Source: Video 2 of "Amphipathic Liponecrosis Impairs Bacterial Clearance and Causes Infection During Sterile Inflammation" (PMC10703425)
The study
The authors use patient samples, rodents and cultured cells to ask how nonesterified fatty acids not bound to their carrier protein, albumin, affect immune cells and their handling of bacteria.

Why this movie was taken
It is one of three matching live recordings, each with a different fatty acid (linoleic, oleic or palmitic); this one is linoleic acid (LA). J774A.1 mouse macrophages are loaded with JC-1, a mitochondrial membrane potential dye: red is the baseline polymeric form, green the monomeric form seen during mitochondrial depolarization. LA containing a coumarin-labelled LA tracer (white) is added after a 30 s baseline. Albumin with an Alexa 647 tracer (purple) is added after about 4 min (a related figure legend says 210 s). Single merged view; on-screen labels name what has been added. Images every 30 s; printed clock (read as min:s) runs 00:00 to 08:30. Scale bar 10 µm. The LA dose is not given in the caption.

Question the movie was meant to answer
Does the labelled fatty acid signal associate with the cells, does the JC-1 signal change, and does either differ after albumin is added?

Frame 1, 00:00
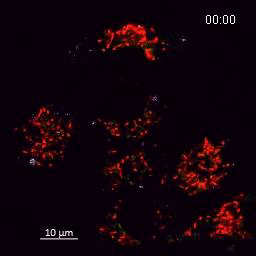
These J774A.1 macrophages are at rest, with polarized mitochondria, before any fatty acid has been added. Their respiratory chains pump protons out of the matrix, and the resulting voltage, negative inside, draws in cationic JC-1 until it stacks into polymers. Here the polymer signal dominates, in separate grains and short rods packed around dark areas that are probably nuclei, as expected of an intact mitochondrial population. Monomer signal is faint and scattered among them. Some cells are densely packed with polymer while those in the middle are sparser, which could reflect differences in potential, dye loading or how the optical plane cuts each cell, so each cell is best compared with itself.

The experiment will add linoleic acid, which in blood travels mostly bound to albumin. Unbound, it can partition into membranes and cross them quickly; in other systems, unsaturated fatty acids uncouple or inhibit respiration. Lost potential should let JC-1 disperse as monomer. Albumin added later tests whether a high-affinity carrier can draw the lipid back out and whether the mitochondria recover. A few specks in the tracer channel already sit on or beside cells; coming before LA, they are probably autofluorescence or background, and uptake must exceed them.

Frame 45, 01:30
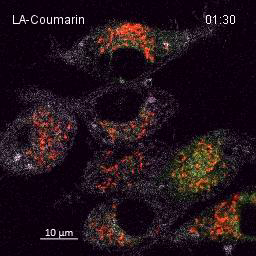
Linoleic acid has entered the macrophages, and mitochondria in some of them are starting to lose potential. The cells were unchanged until 00:30; by 01:00 the LA tracer filled cell bodies and thin processes, well above the early specks, while polymer still marked distinct rods. The tracer spreads through the cytoplasm rather than only outlining the surface, so the lipid has probably crossed the plasma membrane and partitioned into internal membranes. It spares the round dark areas, supporting their reading as nuclei.

Depolarization follows within the next 30 s, unevenly. The polymer-dense cell on the right now has diffuse monomer among blurred, shrunken polymer grains, as expected if JC-1 is leaving the matrix; its lower neighbour shows less, and the others little. A focus shift could blur the rods, but would not readily explain this monomer rise. The left cell holds abundant tracer with little monomer, so tracer brightness alone does not predict depolarization. Uncoupling or respiratory inhibition could each be responsible.

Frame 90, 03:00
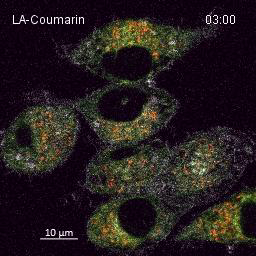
Depolarization has now spread to every macrophage in view, so the cells differ mainly in how long they hold out. By 02:00 the top, left and two lowest cells show monomer through their cytoplasm while their polymer rods break into paler grains; the two middle cells still lack monomer haze at 02:00 and convert by 02:30. The left cell's earlier resistance was therefore only a delay. LA tracer rises by roughly half from 01:30 to 03:00 in the right-hand and middle cells, but little in the left cell, which was already bright. A growing lipid load may thus carry the middle cells past their limit, whereas the left cell more likely exhausted a reserve. Residual polymer grains suggest incomplete potential loss or slow disassembly of JC-1 aggregates.

The right-hand cell, first to respond, now loses monomer as well as polymer while its tracer climbs. That is not repolarization, which should restore polymer; dye may be leaking out through a depolarized or damaged plasma membrane, although bleaching or a focus shift could contribute. Nuclei still largely exclude both signals.

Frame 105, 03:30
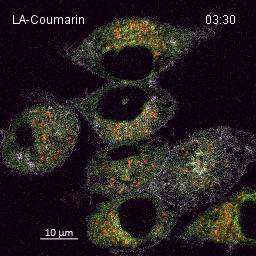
The macrophages remain depolarized and linoleic acid is still building up in them, so the slide continues without any recovery. In the right-hand cell, the first to respond, most remaining polymer grains fade into a pale central patch of mixed signal, while LA tracer keeps rising and fills the cytoplasm to the cell edge. Its JC-1 is thus falling as its lipid climbs, which fits continued polymer disassembly and dye loss better than a general loss of cell contents. The top and lower-right cells keep more polymer, but their grains are duller or less distinct and their monomer slips slightly too, so their mitochondria probably hold only part of their potential while some dye is lost or bleached. A few sharp grains in the neighbour left of the right-hand cell could be holdouts or mitochondria moving into the optical plane.

No albumin tracer is visible in the medium yet. Any rescue must therefore be judged against this declining state.

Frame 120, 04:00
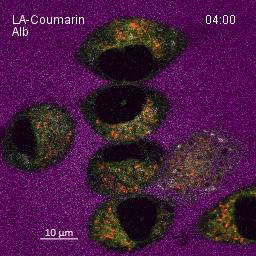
Albumin now bathes the macrophages and appears to be drawing linoleic acid out of them: within one 30 s interval, cytoplasmic LA tracer falls by about a third in the left and middle cells. Albumin tracer fills the medium but not most cells, whose plasma membranes therefore still exclude a protein of about 66 kDa. A pale tracer haze also appears in the medium, strongest in the narrow gap beside the left cell, as expected if albumin carries extracted lipid away, though stirring could contribute. A dim rim inside the albumin boundary fits lipid leaving at the plasma membrane. The thin processes are different: albumin occupies much of where they lay, so they have retracted or left the optical plane, and their tracer loss is not simply efflux.

The right-hand cell shows some albumin signal within an ill-defined edge studded with LA-rich specks. Its plasma membrane has probably failed, although medium above or below a thinner cell could contribute.

Monomer haze dims and polymer grains look sharper in the top and two lowest cells, possibly early repolarization. But the dark, probably nuclear areas also widen, so rounding or a focal shift could explain part of this.

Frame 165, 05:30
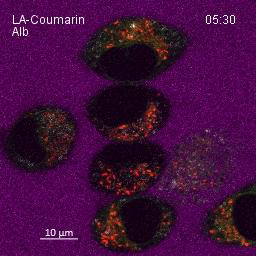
The two middle macrophages are now rebuilding mitochondrial potential as albumin keeps linoleic acid leaving them. Polymer re-forms there as distinct grains by 04:30, close to the grain contrast they had before LA, and by 05:00 their monomer haze is nearly gone. Bleaching or dye loss could remove monomer but would not restore polymer grains. Pumping has probably resumed, pulling JC-1 back into the matrix, although dark nuclear areas are still widening, so a moving focal plane may sharpen some grains.

The middle cells depolarized last and recover most completely, so shorter exposure to low potential may leave less damage. The lowest cell follows with brightening grains, and the top cell shows only a modest gain beside lingering monomer. The left and lower-right cells lose monomer without a clear return of polymer, which could be dye loss rather than recovery. The right-hand cell keeps fading while albumin signal inside it climbs to at least two-fifths of the medium level; this progressive entry favours membrane failure over overlying medium. Some LA tracer persists in the recovering cells, so mitochondria apparently need not be cleared of it completely.

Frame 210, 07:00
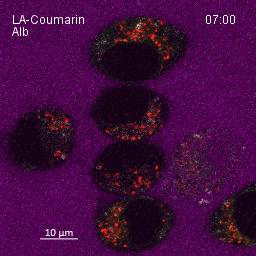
Recovery now reaches some of the slower macrophages, while the leaky one deteriorates further. The left cell, which had regained no clear polymer by 05:30, gathers distinct grains from 06:00; they peak near 06:30 and by 07:00 form an upper cluster and one rounded body lower down. Its recovery was delayed and patchy, so probably only some of its mitochondria hold enough potential. In the lowest cell, polymer is brightest around 06:00. In the top cell, monomer haze persists to 06:30, then largely clears by 07:00 as polymer stands out around the nucleus. The lower-right cell does not catch up: it keeps some monomer while its polymer dims.

The lower middle cell shows fewer, dimmer grains than at 05:30, its total polymer having fallen by about half. Without a monomer rise, renewed depolarization is unlikely; dye loss, bleaching or mitochondria leaving the optical plane fits better. The intact cells' profiles keep contracting, which favours a changing plane or continued rounding.

The right-hand cell loses more JC-1, and albumin signal within it reaches over half the medium level, with LA-rich specks at its edge, perhaps membrane debris. Polymer thus returns only in cells that still exclude albumin, but an intact membrane does not guarantee it.

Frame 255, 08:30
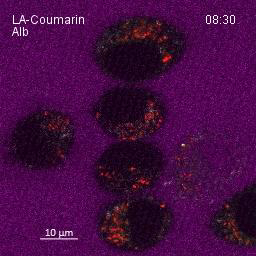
Recovery has stopped building, but the surviving macrophages do not return to the diffuse monomer state seen under linoleic acid alone. Polymer dims gradually through the interval rather than at one moment: by about half in the lower-right cell and about 40% in the top cell, but little in the lowest cell. A bright cluster remains beside the top cell's nucleus and another in the lower middle cell. Renewed depolarization should raise monomer, and none rises, so JC-1 is probably being lost or bleached, or mitochondria are leaving the optical plane as the intact cells' profiles shrink; a modest potential loss cannot be excluded. In the matching palmitic acid recording most cells lose less polymer over the same minutes, so bleaching alone is a weaker explanation if illumination was similar. The left cell's polymer also fades, including its lower body, so its late recovery was not clearly sustained.

These cells still exclude most albumin and keep a little LA tracer. In the right-hand cell albumin signal reaches about 70% of the medium level among scattered polymer and tracer remnants, consistent with advanced lysis.

Overall, LA entry preceded depolarization, and albumin was followed by LA loss and partial, uneven repolarization in intact cells. Without a no-albumin comparison here, spontaneous recovery remains possible.

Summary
Mitochondrial respiration maintains the voltage that concentrates JC-1 into polymers, and unbound linoleic acid (LA) can cross membranes and collapse it, whereas extracellular albumin can bind LA. The macrophages begin with polymer in grains and rods (00:00-00:30). LA tracer enters their cytoplasm by 01:00 and keeps rising in several cells to 03:30. Monomer rises first in the right-hand cell at 01:30 and in all cells by 02:30-03:00, so lipid entry precedes depolarization. Albumin surrounds the cells at 04:00, and LA tracer falls by about a third within 30 s while a brief tracer haze appears in the medium. The middle cells re-form polymer grains by 04:30 and lose monomer by 05:00; the lowest cell follows, the top cell gains modestly, the left cell recovers late and patchily, and the lower-right cell loses monomer without clearly regaining polymer. The right-hand cell progressively admits albumin and degenerates, probably because its plasma membrane had failed. Polymer then declines gradually in most cells without a monomer rise, so dye loss, bleaching or focal change is likelier than renewed depolarization, though modest potential loss remains possible.

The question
The movie answers partly. LA tracer clearly associates with the cells from 01:00, and its spread through the cytoplasm suggests entry. JC-1 clearly shifts from polymer toward monomer, cell by cell, from 01:30 to 03:00. Both signals differ after albumin: tracer falls from 04:00, and monomer falls in all cells, but convincing polymer return is limited to some of them. That albumin causes the recovery is plausible from its timing, but not proven. In endothelial cells from related work, albumin likewise removed LA-coumarin and restored a potential-sensitive dye (PMC9045865). In the matching palmitic acid recording, tracer enters yet most cells keep polymer with little monomer, which argues against illumination or tracer alone as the cause, if settings were similar. There is no LA-only, vehicle or albumin-only JC-1 control, only about seven cells are seen, and the focal plane or cell shape changes. Coumarin reports a tagged tracer, not all the LA.

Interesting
1. The right-hand cell, rich in polymer at the start, depolarizes first and lyses; other rich cells follow early, and the sparse middle cells hold out longest. High dye load or potential might sensitize cells, perhaps with added phototoxicity, or simply make monomer easier to detect. Low confidence: the sparse lowest cell responded as early as the left cell, and in the oleic acid recording the early-responding cell that admits albumin had little polymer in view. Vary JC-1 dose and illumination, and repeat with TMRM and a membrane-impermeant death dye.

2. Recovered mitochondria appear as rounded grains and clusters (05:30-08:30), unlike many of the starting rods. In a separate MitoTracker recording, rods round up within about a minute of LA with no albumin present, so the shape change probably belongs to the injury, and potential may return before shape. Swelling could act that fast; fragmentation is also known to follow potential loss (PMC5346411). Moderate confidence in the change, low in its cause. Image a potential-independent mitochondrial marker in z-stacks, with OMA1 or DRP1 inhibited.

3. The intact cells lose their tapered processes and round up from 04:00, and their albumin-free profiles shrink by about a third by 08:30. The dark areas I read as nuclei begin widening before albumin, by 03:00-03:30 in the left and lower middle cells, then more than double at 04:00. Retraction or a shift of the plane within rounding cells fits better than whole-cell swelling. Most cells in the palmitic recording keep their processes in albumin, so albumin alone is an unlikely cause. Moderate confidence in rounding, low in its cause. Add nuclear and membrane dyes, measure volume, and compare albumin alone.

